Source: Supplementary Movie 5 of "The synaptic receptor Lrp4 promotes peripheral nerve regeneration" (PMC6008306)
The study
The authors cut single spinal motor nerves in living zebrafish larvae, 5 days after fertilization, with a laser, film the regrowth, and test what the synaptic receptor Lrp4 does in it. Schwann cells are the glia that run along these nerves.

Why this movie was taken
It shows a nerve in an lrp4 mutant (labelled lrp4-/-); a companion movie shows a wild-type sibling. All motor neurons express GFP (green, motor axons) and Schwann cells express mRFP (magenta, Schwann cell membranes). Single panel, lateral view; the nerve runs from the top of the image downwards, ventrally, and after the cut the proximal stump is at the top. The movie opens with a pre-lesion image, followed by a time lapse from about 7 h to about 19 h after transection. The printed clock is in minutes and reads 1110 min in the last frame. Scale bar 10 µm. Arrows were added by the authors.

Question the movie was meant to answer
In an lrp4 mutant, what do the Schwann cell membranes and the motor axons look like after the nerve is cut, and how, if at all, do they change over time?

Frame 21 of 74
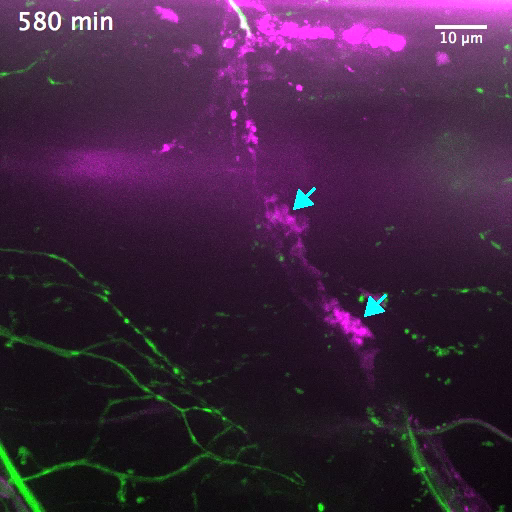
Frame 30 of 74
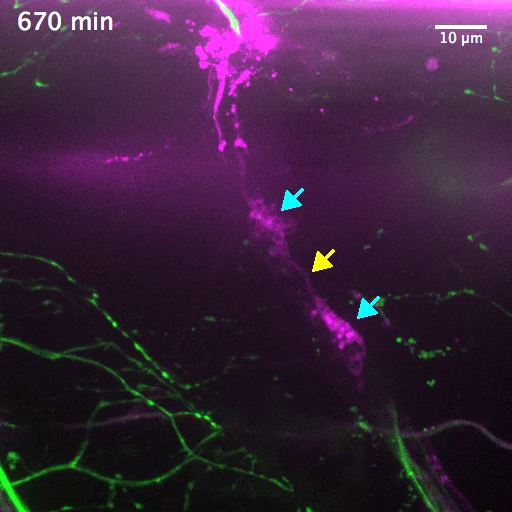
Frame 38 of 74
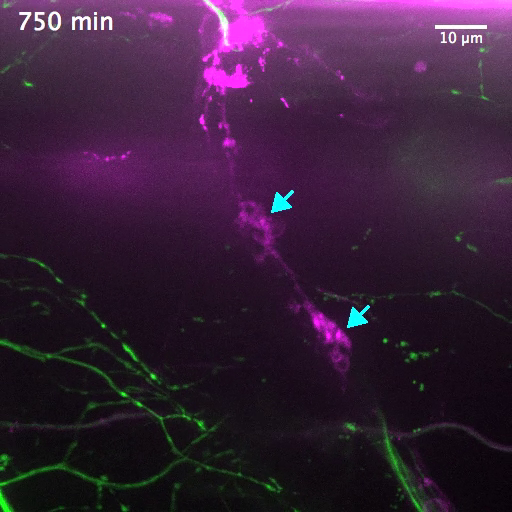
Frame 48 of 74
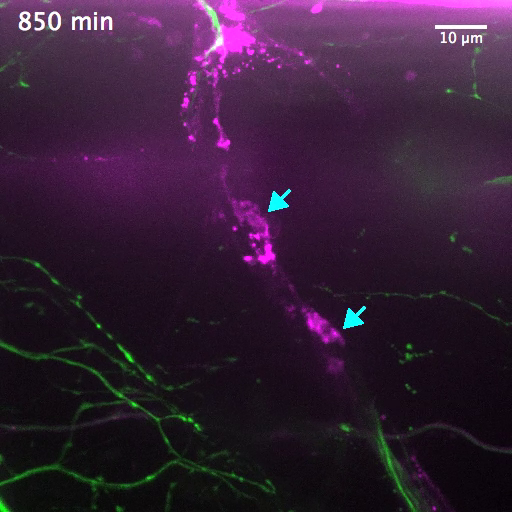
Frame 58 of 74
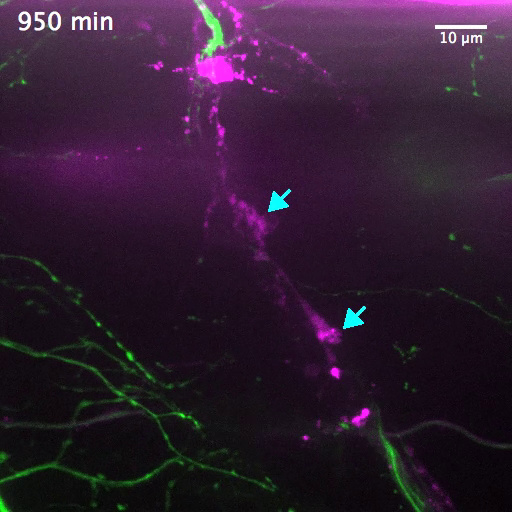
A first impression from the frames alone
Beaded mRFP process moves out along a lost side branch hours before an axon takes a similar route. Seen: a short beaded mRFP-positive process leaves the nerve near the stump at 440-580 min. Its beads then lie progressively farther out at about 600-710 min, by roughly 10-15 µm beyond the field drift, and remain faintly visible later. A thin GFP-positive axon occupies about this course at 1050-1110 min. Inference: a glial or other mRFP-positive process may keep or mark the branch route and guide reinnervation, even while the main-track glia stay disorganised. Nearby blurred mRFP, probably from another structure at a different depth, makes this uncertain.

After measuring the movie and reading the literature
Lost nerve branch refilled from both ends
In one cut fish motor nerve, red-labelled (probably glial) beads shifted along the path of a lost side branch, and hours later green-labelled nerve processes refilled that path from both ends; whether the beads guided them was not tested.

What could not be tested comes first: depth, the identity of the red process, the source of the far green process, and any guiding role. What follows is one branch of one lrp4 mutant nerve.

Before the cut, a thick motor side branch leaves the dorsal part of this nerve, curves left and runs along the mid-flank out of view. By 440 min its GFP is gone. The first reader saw mRFP beads shift outward on this route and an axon take it later.

The shift is real but not a steady advance. After drift correction, the median position of red signal goes from about x 140 at 580-600 min to about x 100 at 660-720 min, 7-9 µm outward, while a landmark on the main nerve stays put. Against a simple outward move, the beads were already near x 115 at 440-450 min, pulled in, went out, and wandered later. An overlapping blurred red band fades when the shift begins, so some outer beads may have been unmasked. Few bright beads remain by about 980 min.

The axon half needs correcting. Two GFP processes fill the route. One appears at the far end at about 680 min and its front reaches x 77 at 940 min, about 0.05 µm/min, with some backward steps. Later readings beyond x 80 are too close to crosstalk over the beads to trust. The other leaves the stump side at about 1040 min at roughly 0.5 µm/min, like the paper's followers at 0.47, and the route is continuous by 1080 min. So the first GFP process to re-enter this branch did so from the opposite end.

The full sequence repeats in 0 of 4 other movies. A far-side process lies on the branch route in 1 of 4, movie 3 (lrp4-/-), but its front fluctuates with little net gain and never meets a stump axon. Wild-type films are obscured or ambiguous, so no genotype claim follows. The red part cannot be checked elsewhere.

My reading is that glial membrane or its debris lies on the lost branch route and is mobile, and that GFP processes refill it from both ends, the far one perhaps from a spared neighbour. All may simply share an anatomical groove, which I rate more likely than guidance.

Fig. 3, the text and the movie descriptions do not report this; Fig. 3's magnified region omits the branch. MOESM1 was not opened. Schwann cell guidance and sprouting by uninjured axons are known elsewhere, so this is a single instance of known kinds. Cutting the neighbour as well would test the source; ablating the glial process would test guidance.

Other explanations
(1) Pure field drift: excluded (under 3%); landmark fixed while beads shift 35-45 px.
(2) Stationary beads coming into focus or unmasked as the blurred band fades: about 20-25% as the main cause, likely a contributor for the outermost beads. For: the band fades at the same time. Against: the cluster at x 135-150 empties as x 90-125 fills, passing through intermediate positions.
(3) Debris carried or cleared by a phagocyte: about 25%. For: mobile bright mRFP bodies travel along the main nerve in frames 48-74. Against: beads stay strung on the branch course for hours.
(4) GFP bleed-through into red: under 5%; red precedes green locally by hours.
(5) A single axon growing outward, as first described: rejected for this branch by checks.
(6) The far GFP process is a looping regenerate of the cut nerve or a surviving distal fragment: about 35% together. Or it gradually entered the focal range instead of growing: about 10-15%, not tested.
(7) Glia and axons independently use the same anatomical groove (probably the horizontal myoseptum), with no guidance between them: about 50-60%, the simplest account of the shared route.

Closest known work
Nearest opened paper: PMC6008306 (source): same movie; regenerating axons touch granular Schwann cells on the main track; pioneers 0.24 and followers 0.47 µm/min. Left as new: events on the side branch, in one nerve.
PMC10464982 (opened by keyword): Schwann cells needed for axon sorting at the fin plexus, tested by ablation. Same idea of glia at branch choice points; different nerve, not a trunk side branch, and our film has no such test.
PMC6396928 (opened by keyword): same lab and reporter; Schwann membranes round up and widen after transection. Passages found do not report side-branch glial movement or opposed growth.
PMC4457030, PMC4214607 (abstracts only): live Schwann cell-axon interactions in lateral line repair; sensory, not motor branches.
PMC2805760 (abstract only): zebrafish trigeminal axons, injured and uninjured, grow into denervated skin and compete. Closest to refilling from a neighbour; different neuron type.
PMC6914761 (abstract only): Schwann cell migration and axon growth in the mouse sciatic bridge.
PMC11007315 (abstract only): collateral sprouting by spared afferents in mouse skin.
From memory, not tested: terminal Schwann cell processes leading motor sprouts in mammals. Two targeted searches returned no zebrafish trunk motor case; the search covers only titles and abstracts of open papers.

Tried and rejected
A max-of-band green threshold failed to track the left front because of gaps; replaced by a smoothed ridge profile against the 510-660 min baseline. That second detector was chosen after the first failed and its ridge was drawn from late frames, so it is not independent. Its values at 1080 min onward mean only that the route is continuous. Fronts beyond x 80 at 980-1040 min are withdrawn as firm because of green crosstalk over the beads. High-gain red view saturated and was not used. Movie 3 was first taken as a repeat of growth toward the nerve; its front trace supports only presence and brightening, so the repeat is narrowed.

